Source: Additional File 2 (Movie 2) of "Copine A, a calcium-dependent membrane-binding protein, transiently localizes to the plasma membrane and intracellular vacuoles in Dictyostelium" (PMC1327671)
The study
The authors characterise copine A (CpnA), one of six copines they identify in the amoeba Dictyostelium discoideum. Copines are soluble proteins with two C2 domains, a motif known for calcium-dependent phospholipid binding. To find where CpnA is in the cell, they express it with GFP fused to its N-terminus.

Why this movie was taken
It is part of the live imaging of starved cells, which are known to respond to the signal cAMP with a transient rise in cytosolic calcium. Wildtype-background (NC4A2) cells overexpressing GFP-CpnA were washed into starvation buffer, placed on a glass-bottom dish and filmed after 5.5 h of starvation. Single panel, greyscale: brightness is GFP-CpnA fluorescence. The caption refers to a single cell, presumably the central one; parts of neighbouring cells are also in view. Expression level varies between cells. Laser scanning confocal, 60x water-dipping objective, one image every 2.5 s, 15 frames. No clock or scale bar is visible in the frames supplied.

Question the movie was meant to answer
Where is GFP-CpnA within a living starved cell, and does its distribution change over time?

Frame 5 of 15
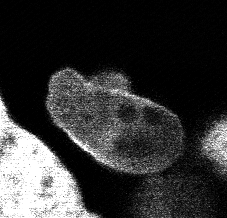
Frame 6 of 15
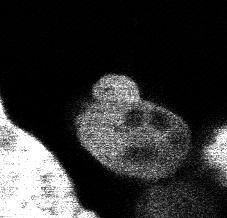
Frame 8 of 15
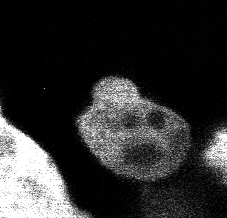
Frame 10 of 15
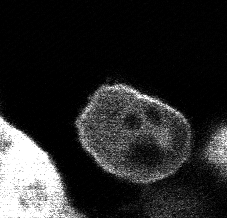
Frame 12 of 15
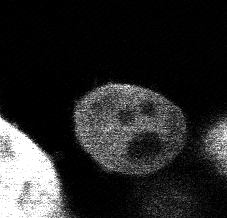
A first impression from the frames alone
Two full bind-and-release cycles of CpnA start only about 10 s apart, with no third in the next 15 s. Seen: a rim is present in frame 5, gone in frame 6, back in frames 9-10 and mostly gone by frames 11-12. The cytosol dims and refills in opposite phase, so existing protein moves. Established: cAMP pulses in starved cells normally come minutes apart. Inference: a pair of events this close suggests a bursting or excitable calcium source inside the cell, or a local mechanical or light-induced trigger, rather than one external pulse per event. At 2.5 s sampling the first event occupies a single frame, so equally short events could be missed and the true rhythm is unknown.

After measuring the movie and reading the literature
Calcium-sensing protein visits the membrane twice, seconds apart
In one starved amoeba a calcium-sensing protein jumped from the cell fluid to the cell's outer membrane and back twice within about 20 seconds, which is real but is exactly what the original paper reports, plots and discusses.

What could not be tested comes first. No movie here carries a calcium reporter, a channel mutant or a laser-dose series in starved cells, so the cause of the two events is untested. What follows is about where the protein goes.

In the one scorable cell of this movie, GFP-CpnA sits in the cytosol for frames 1-4, forms a rim in frame 5, returns in frames 6-8, forms a stronger rim with internal membrane labelling in frames 9-10, and fades from the rim by frame 15. The rim-to-cytosol ratio runs 0.81-0.85, 1.31, 0.91-0.99, 1.90 and down to 0.92, and cytosolic brightness moves oppositely. Splicing, duplication, saturation and bleaching do not explain it. 'Full cycles' is too strong: the first event is one-sided, neither cycle resets completely, and a cruder perimeter measure missed the first event. 'No third' covers only 12.5 s.

Repetition in one cell appears in 2 of 4 other starved-cell movies. The S3 cell peaks six times at gaps of 5-12.5 s, one peak weak, and the S1 cell once. In S4, 2 of 4 trackable cells repeat, noisily. S5 shows single, longer events.

The inference, a calcium source within the cell or a local or light trigger rather than one cAMP pulse per event, is plausible. CpnA binds membranes in a calcium-dependent way, cAMP-linked calcium oscillations take minutes, and the authors saw no response to added cAMP. Against a complete exclusion, later work from the field saw a weak, inconsistent CpnA response to cAMP. Laser stress is a serious rival, since this cell blebs and rounds up. A rough test went against light alone: at 100% laser, 0 of 29 cells showed a reversible rim before losing fluorescence. Those cells were in water and not described as starved, and a 0 of 29 count still allows about 10%, so stress acting on starved cells remains open. A Piezo-type mechanical trigger is possible, but the S1 event comes with little shape change.

None of this is new. The caption says 'twice', Fig. 4B prints the frames with rims at 5 s and 15-17.5 s, and the Discussion makes the same contrast with 6-7 min cAMP waves and names fast calcium spikes and laser stress. The one detail I did not see in print, the coincidence of the first event with a bleb just before retraction, rests on one cell.

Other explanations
1) Laser stress, about 40% as trigger. For: proposed by the authors; 10% argon transmittance every 2.5 s; cells are damaged within minutes and bleb; this cell blebs and rounds. Against: only 1-4 in 100 cells respond, more with longer starvation; at 100% laser in S6, 0 of 29 cells showed a reversible rim before fluorescence loss. Limits of that test: S6 cells were in water and the paper does not describe them as starved; 0 of 29 allows up to about 10% of cells; the same rule catches 2 of the 3 seeded S5 responders, missing the weakest. It argues against light alone being enough, not against light acting on starved cells. 
2) Mechanical (Piezo-type) trigger tied to bleb or retraction, about 15%, overlapping 1. For: event 1 coincides with the bleb and precedes retraction; load gives Piezo-dependent calcium entry and blebs (PMC7007555). Against: that response took about 20-25 s under sustained load; S1 shows a strong event with little shape change; order within one frame is unresolved. 
3) One external cAMP pulse per event, about 5-10%. Against: minutes-long period, failed cAMP challenge. For some role: 2018 response, onset 7-9 s, about 15 s on the membrane. 
4) Splice or optical artefact, about 2%. 
5) Calcium-independent rebinding, about 10%; not tested in intact cells.

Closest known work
PMC1327671 (the source; opened) is the nearest: same cell, same two events, essentially the same inference. Nothing in the first reader's claim is left as new; only the numerical time course here is added. 
PMC6048903 (opened): same reporter reversibly moves to the plasma membrane after applied cAMP, onset about 7-9 s, about 15 s on the membrane, subtle and often absent. Differs: applied stimulus with caffeine; no paired spontaneous events in the passages read. 
PMC9300675 (opened): calcium reporters, 2.95-5.29 min cAMP-linked oscillations and irregular slug bursts; slower, multicellular. 
PMC7007555 (opened): Piezo-dependent calcium entry and blebs under load; no copine. 
PMC3919814 (opened by keyword): no passage on spikes or oscillations matched. 
PMC555953, PMC13696953: search results only.

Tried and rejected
Whole-perimeter rim/core ratios: biased by touching cells; in a check they missed the frame-5 event and merged cells in S1. Replaced by angular sectors and edge profiles. Automatic multi-cell tracking: gave 0 of 8 in S5 although rims are visible, and in S6 flagged 22 of 45 tracks because ruptured ghosts were counted; both counts rejected. S4 counts from it (2 of 4) are kept as rough. A rerun for S6 produced no output and was repeated faster, restricted to frames before 25% fluorescence loss, with S5 cells as positive and negative controls. Splice, duplicate and background checks found nothing. Two literature searches on light-induced calcium stress and fast oscillations gave no closer paper.

